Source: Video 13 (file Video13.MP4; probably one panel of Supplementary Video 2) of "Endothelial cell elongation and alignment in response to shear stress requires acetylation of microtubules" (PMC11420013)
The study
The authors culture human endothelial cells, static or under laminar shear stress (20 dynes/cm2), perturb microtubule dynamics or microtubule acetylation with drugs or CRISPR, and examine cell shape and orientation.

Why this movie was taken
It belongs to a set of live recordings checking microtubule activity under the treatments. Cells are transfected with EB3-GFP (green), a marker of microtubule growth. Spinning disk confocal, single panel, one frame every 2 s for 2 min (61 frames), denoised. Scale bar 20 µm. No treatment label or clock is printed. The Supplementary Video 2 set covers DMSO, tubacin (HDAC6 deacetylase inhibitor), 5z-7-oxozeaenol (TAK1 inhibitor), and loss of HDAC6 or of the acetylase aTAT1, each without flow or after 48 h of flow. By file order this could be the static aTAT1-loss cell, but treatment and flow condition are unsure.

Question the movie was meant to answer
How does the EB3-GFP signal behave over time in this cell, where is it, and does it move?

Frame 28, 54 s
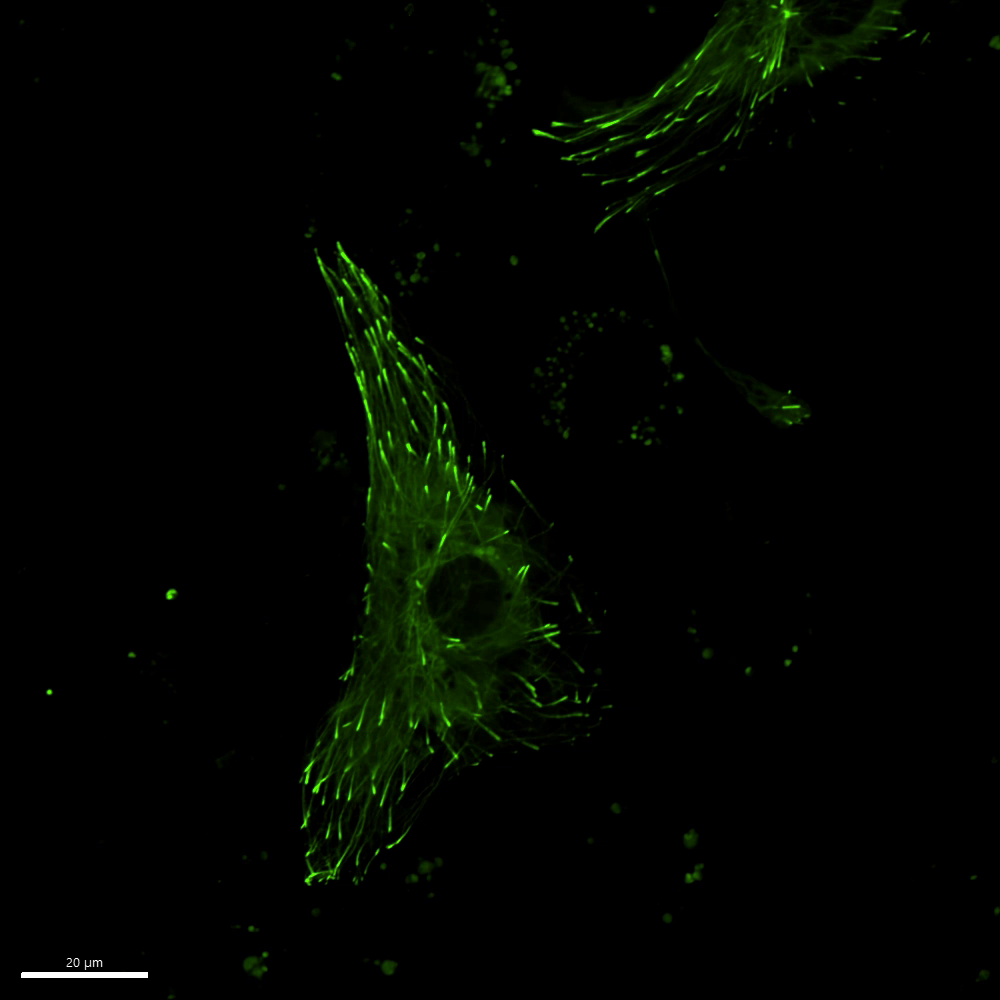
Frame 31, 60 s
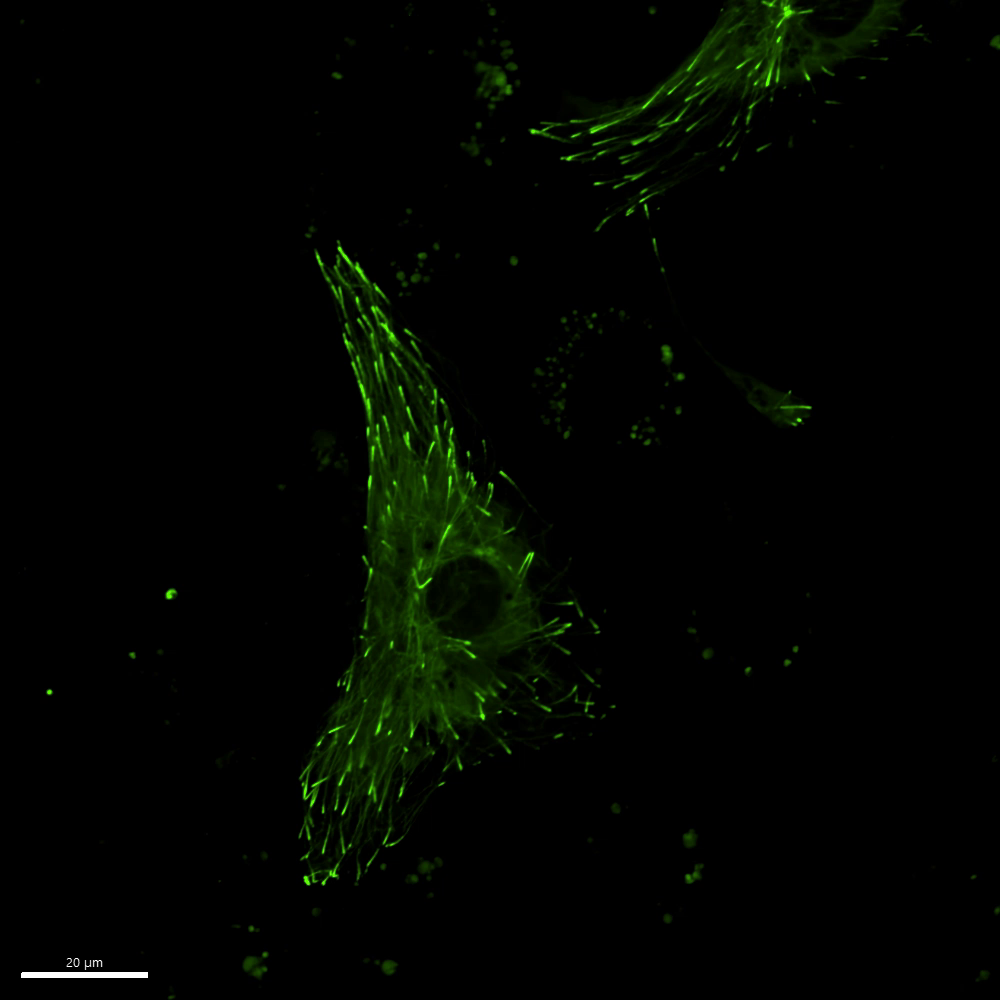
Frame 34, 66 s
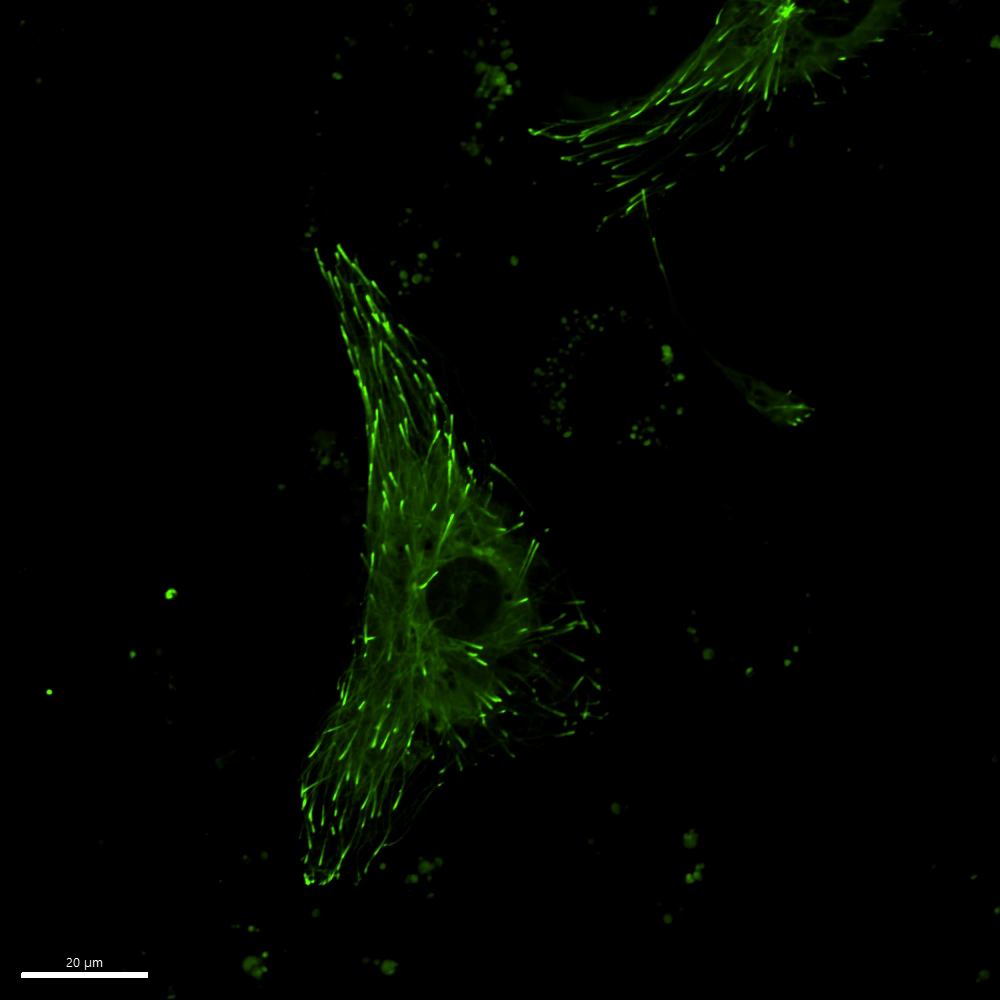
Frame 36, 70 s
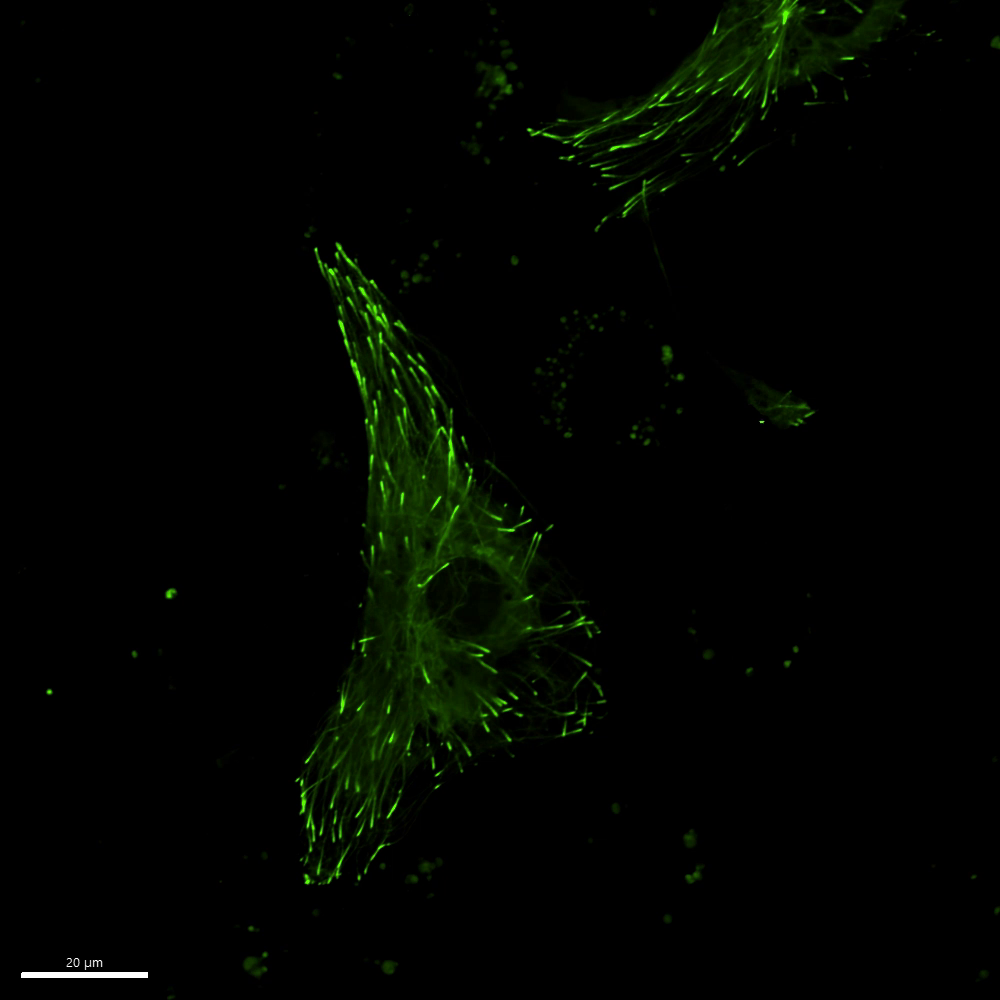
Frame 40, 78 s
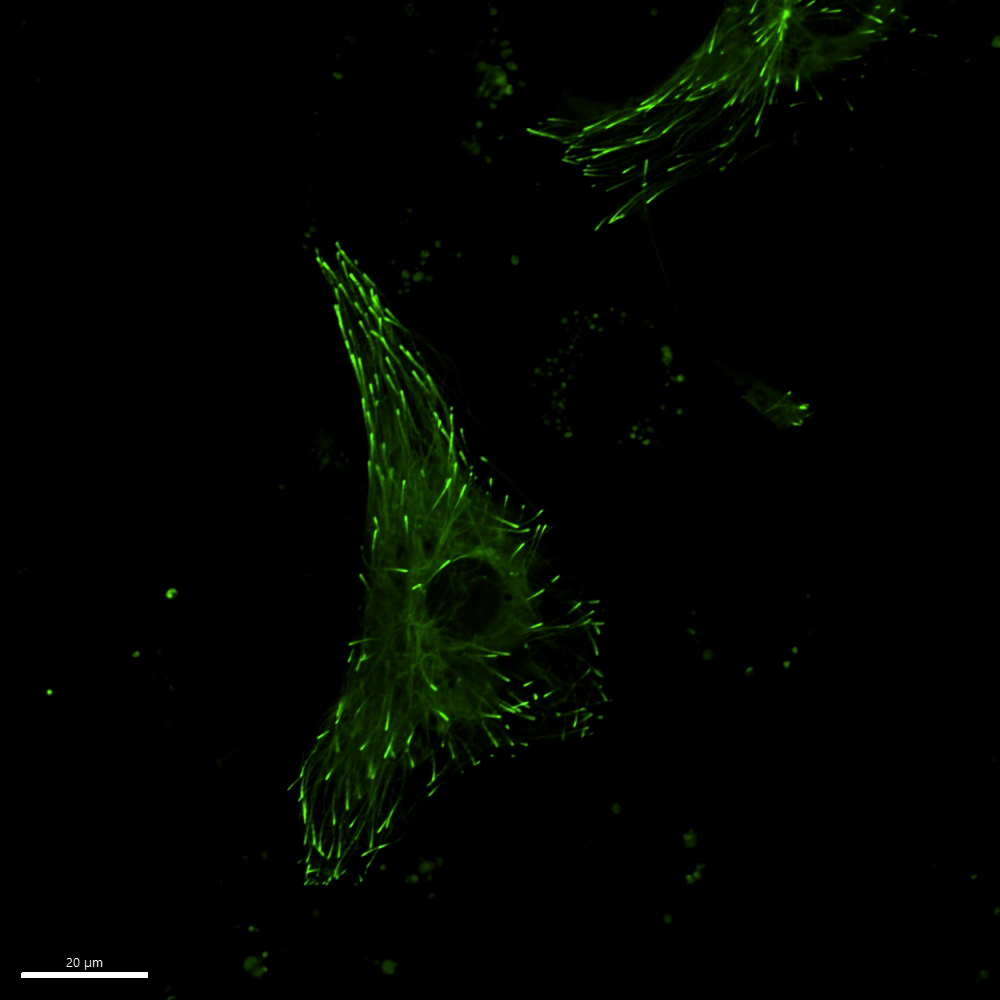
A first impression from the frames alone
A dim site beside the nucleus seems to release plus ends in bursts separated by a lull. Seen: ends diverge from one near-stationary point at about 54-78 s, EB3 there falls to remnants by 94 s, then ends emerge again on several headings at 100-120 s. Ends also diverged here at 0-10 s and 20-30 s. Known: centrosomes and Golgi nucleate microtubules. Inference: activity may be episodic rather than steady. Repeated rescue on old lattice, or ends entering focus, could look alike. An inward-growing end crosses about 1.5 µm away at 86 s, so not every end here starts here.

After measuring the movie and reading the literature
Likely centrosome sheds microtubule ends; no proven bursts
In one cell, a fixed bright point beside the nucleus, probably the centrosome, sent out 10 clear new microtubule ends in two minutes with timing no burstier than chance, and two of the ends that seemed to start a new burst were older ends that had slowed and resumed.

Three tests that would settle this cannot be run on this movie: a centrosome or Golgi marker, a z-stack, and a recording long enough to contain several lulls. What follows rests on one cell and one lull.

Beside the nucleus, on the side of the long microtubule bundle, is a fixed bright point on which microtubules converge. I counted 10 clear ends leaving it in two minutes, 12 with two weak buds, on several headings. The first reader was right about this vertex, and right that it goes quiet: its core is dimmest at 90-98 s.

The step to bursts is not supported. By hand count the intervals are no more clustered than random times (CV 0.65 or 0.49), and the 28 s gap would be matched or exceeded in over half of random trains. Simulated sites that switch fully on and off gave so low a CV in under 1% of runs. Three things speak the other way. Automatic ring crossings are uneven (4,1,1,2,1,4 per 20 s), though within chance. Detection power is only 21-57% for three of four switching patterns. The longest-gap test has almost no power. So strong switching is unlikely if my readings are right, and mild switching stays open.

The apparent restart is partly explained. Of three ends that seem to emerge at 98-100 s, two are older: the inward-growing end seen at 86 s slowed beside the vertex and carried on past it, and the lower-left end left at 70-74 s, crept, and sped up. Why they slowed is untested, and two cases cannot show a shared cause.

The imaging also changed: spots outside the cell dimmed by about a third at 66-72 s. I first gave this more weight. But the neighbour's hub does not dim, the vertex recovers while the spots stay below their earlier level, and comet number and speed are steady, so at most it contributes.

The likely reading is a centrosome with modest output. Similar hubs appear in the neighbour and in Videos 9 and 12, without an evident lull; Video11's is partly resolved and Videos 14 and 15 show none.

The paper uses EB3-GFP to check that microtubules are active and says movement is similar across treatments. S1E suggests this is the static aTAT1-knockout cell, but one cell says nothing about aTAT1. Departures from a perinuclear locus were already counted in U2OS, and the endothelial centrosome is a known focus of new growth. Little is left as new.

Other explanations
1. Truly episodic emission (about 8%). For: one 19-28 s gap, then departures at 99, 104, 115 s; uneven ring counts. Against: hand CV below random, under 1% likely in four on/off models, no lull seen at 3 other hubs (weak). 21-57% power for three of those models, so mild forms are open.
2. Focus or intensity change makes the whole lull (about 7% as sole cause; possible contributor). For: extracellular spots and haze near the vertex drop about a quarter to a third at 66-72 s. Against: neighbour hub does not dim, vertex recovers while spots stay below their earlier level, comet number and speed flat. Focus itself cannot be tested without z.
3. Local hindrance: two ends near the vertex slowed together at 86-96 s and resumed at 96-98 s with no whole-cell slowing. Seen for 2 ends; shared cause untested.
4. Rescue or growth along old lattice (about 5% for most departures): two ends follow one right-hand path (56, 62-68 s) and two one lower-left path (70, 104 s). Not excluded for these 4; does not easily give one common origin for several headings.
5. On identity: a Golgi or other site rather than the centrosome, about 15%. Not testable here.

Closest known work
Nearest: PMC4074188 (passages opened). EB1-GFP ends emerge from one perinuclear locus, 'most likely the centrosome', at 28.4 per min in U2OS and 10.9 after Cep192 loss. Same: live departures from one locus. Differs: averages, no interval timing in the passages read; another cell type. Left as new: only a two-minute list of departure times from one endothelial cell, which shows no proven bursts.
PMC5898915 (passages opened): in HUVEC, EB3-GFP tracing shows the centrosome as a focus of new growth beside a large non-centrosomal population. Same cell type (HUVEC is the paper's knockout line) and marker; no departure timing in the passages read.
PMC4911123 (passages opened): EB3 tracking with centrin; nucleolin and nucleation; no burst timing seen.
PMC9879976 (opened by word search, no match; abstract): interphase centrosomal nucleation needs ch-TOG.
Searches on bursts and waiting times gave no report of episodic emission at interphase centrosomes; they cover titles and abstracts of open papers only.

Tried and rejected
Automatic tracks near the vertex break up because departing ends merge with the steady core, so departures were read by hand. Ring crossings (13 at the vertex, 24 neighbour, 77 Video9, 33 Video12) mix passing and emitted ends. They were kept as a check; they go partly against the even hand counts but not beyond random. The longest-gap test has 2-9% power and is close to uninformative. My first positive control, an invented bursty train, gave P = 0.20, so power was then simulated. Whole-cell slowing and large drift rejected. Imaging change as sole cause rejected, since the neighbour hub does not dim. Needed but impossible here: centrin or Golgi marker, z-stack, longer recording, blind second reader, nocodazole washout.

